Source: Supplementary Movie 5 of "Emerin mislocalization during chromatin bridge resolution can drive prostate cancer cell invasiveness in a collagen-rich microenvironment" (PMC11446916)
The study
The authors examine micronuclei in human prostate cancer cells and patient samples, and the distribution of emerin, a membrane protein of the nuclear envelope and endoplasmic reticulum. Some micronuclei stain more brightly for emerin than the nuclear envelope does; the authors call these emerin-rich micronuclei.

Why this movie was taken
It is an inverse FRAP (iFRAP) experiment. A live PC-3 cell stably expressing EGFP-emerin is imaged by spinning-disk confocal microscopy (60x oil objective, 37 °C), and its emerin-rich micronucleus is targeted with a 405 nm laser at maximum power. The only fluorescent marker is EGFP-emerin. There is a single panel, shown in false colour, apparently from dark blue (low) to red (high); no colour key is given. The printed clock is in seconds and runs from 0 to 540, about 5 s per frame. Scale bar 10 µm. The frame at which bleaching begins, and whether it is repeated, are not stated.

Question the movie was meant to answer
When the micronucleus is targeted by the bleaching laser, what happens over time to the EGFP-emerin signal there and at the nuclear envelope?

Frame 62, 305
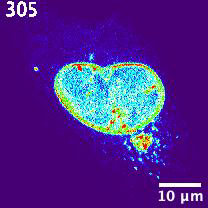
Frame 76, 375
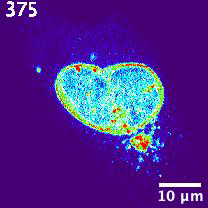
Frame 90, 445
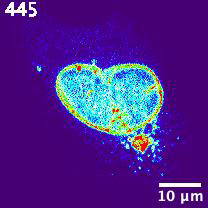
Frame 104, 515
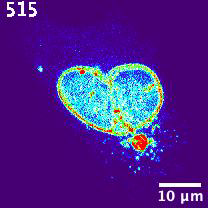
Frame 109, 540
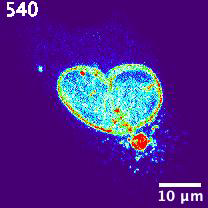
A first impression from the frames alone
A fold grows from the notch toward the intranuclear bright cluster, which realigns into a streak pointing at the micronucleus. Seen: from about clock 300 a curved line grows inward from the notch. By about 400-540 a line runs down the middle of the nucleus toward the bright internal spots. Those spots, an open cluster at 60-165 s, become an oblique streak that meets the envelope at the point nearest the micronucleus, with a gap of about 1 µm or less. The notes treat the spots as static folds and do not mention this alignment. Inference: the micronucleus may sit at the end of an envelope groove or invagination. That would give a short membrane route for emerin, or mark a mechanical tether such as a remnant chromatin bridge. Against this, the straight vertical part of the line lies close to apparent compression-block edges, so only the curved fold and the oblique streak are solid evidence. Tilt could also bring an existing fold into focus.

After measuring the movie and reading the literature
Old nuclear fold reappears; micronucleus link untested
In the one cell filmed, a crease in the main nucleus that was already there before the laser pulse fades and then returns over several minutes, and although its bright lower end lies next to the micronucleus, the movie cannot show whether the two are physically linked.

What cannot be tested comes first: there is no z-stack, DNA, lamin or ER marker, so neither the cause of the fold's return nor a link to the micronucleus can be settled. Everything in Movie 5 is one cell.

The fold is real. After recovering an approximate intensity scale, averaging over time and registering, a line, sometimes several in parallel, runs from notch to bright cluster late in the movie. It is not a compression edge: there is no 8- or 16-pixel block pattern.

It does not form for the first time. A V-shaped fold hangs from the same notch at clock 0-20, and the authors' Fig. 4d prints it. It fades by 40-60 s while the left rim widens from 4 to 8 pixels, and returns as the rim sharpens and section area falls by about 11 percent. A second interior region dips and returns too, so this is a change of the whole imaged nucleus. Fold strength follows area and rim width, but time alone does as well, so cause is not shown. A shifted plane or tilt, and real flattening followed by rounding, both remain; spots stay sharp, so simple defocus does not explain it.

The cluster's axis turns from 96 to 55 degrees, close to the 50 degree direction of the micronucleus. The spots hardly move. One strand fades, and a tip spot beside the micronucleus brightens; the tip region was dimmed at the pulse and recovers alongside the micronucleus while distant envelope stays steady. The realignment is therefore probably part bleach recovery and part lost strand.

A dark gap of about 1 micrometre persists to the end, although it becomes shallower, which could be blur or membrane. The micronucleus is already refilling by 25 s, as the fold fades.

Elsewhere, one unbleached cell in Movie 6 has a nuclear line that ends at a bright body in 3 of 6 frames; the fit failed in the others. Movie 4 has folds that do not point at its micronucleus and do not dip, though its rim width fluctuates. Alignment in two of three cells is no rule, and chance is about one in five for the Movie 6 geometry (inference).

Reversible wrinkling when nuclei round is known (PMC13650492). Six short searches showed nothing on folds ending at micronuclei. I did not view Figs 5-7 or the supplementary figure pages. The finding is mostly ordinary; what remains is an idea for scoring fixed z-stacks.

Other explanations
1. True reversible wrinkling as the nucleus rounds. FOR: fold inverse to section area; known behaviour. AGAINST: rim broadens at the same time; no dip in Movie 4. About 35% as main cause.
2. Physical link, groove or membrane route to the micronucleus. FOR: end alignment here, 3 of 6 frames of one other cell; gap becomes shallower with time, which could be membrane or blur; bridge origin in the paper. AGAINST: gap never closes; micronucleus refills by 25 s (1.79 at 10 s, 3.87 at 25 s) while the fold is fading; Movie 4's folds are not aligned. Needs z-stack, DNA, lamin and ER markers, or bleaching of the streak: none can be run. About 13%.
3. Fold and micronucleus share a cytoskeletal or centrosomal axis. Untested, no marker; about 15%.
4. Chance alignment: about 0.2 per line and body for the Movie 6 geometry (inference, 9 of 43 px). Not excluded.
5. Compression artefact: rejected.

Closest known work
PMC13650492 (opened) is the nearest: nuclear wrinkles are dynamic and reversible and form as nuclei round and cross-section falls. Same: fold becomes visible as section area falls. Differs: epithelial and other lines, lamin B1, no micronucleus or laser. PMC11446916 (opened, source): same cell, fold printed but not discussed. PMC5349585, PMC10559310, PMC11033523 (listings only): emerin in nuclear invagination; cytoplasmic DNA container with emerin; contractility-linked wrinkling. Six searches showed no title or opening about a fold ending at a micronucleus; this is a short search. What is left as new is only an untested idea, the fold-to-micronucleus alignment.

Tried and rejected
Block-edge artefact: no periodicity. Fold as first-time growth: present pre-bleach. Rotation of the cluster: spots nearly stationary. First area and notch-depth measures: late masks lost nucleus, notch depth unstable; area replaced in a check, notch depth not used. The a check fold score gave weaker correlations (area -0.76, rims -0.65 and -0.78) than a check. Second interior control was not flat. Movie 6 line fit failed in frames 1-3, including frame 3 where by eye a line ends at the body. Movie 4 bottom-rim width jumps to 8-10 px after 450 s; not interpreted.

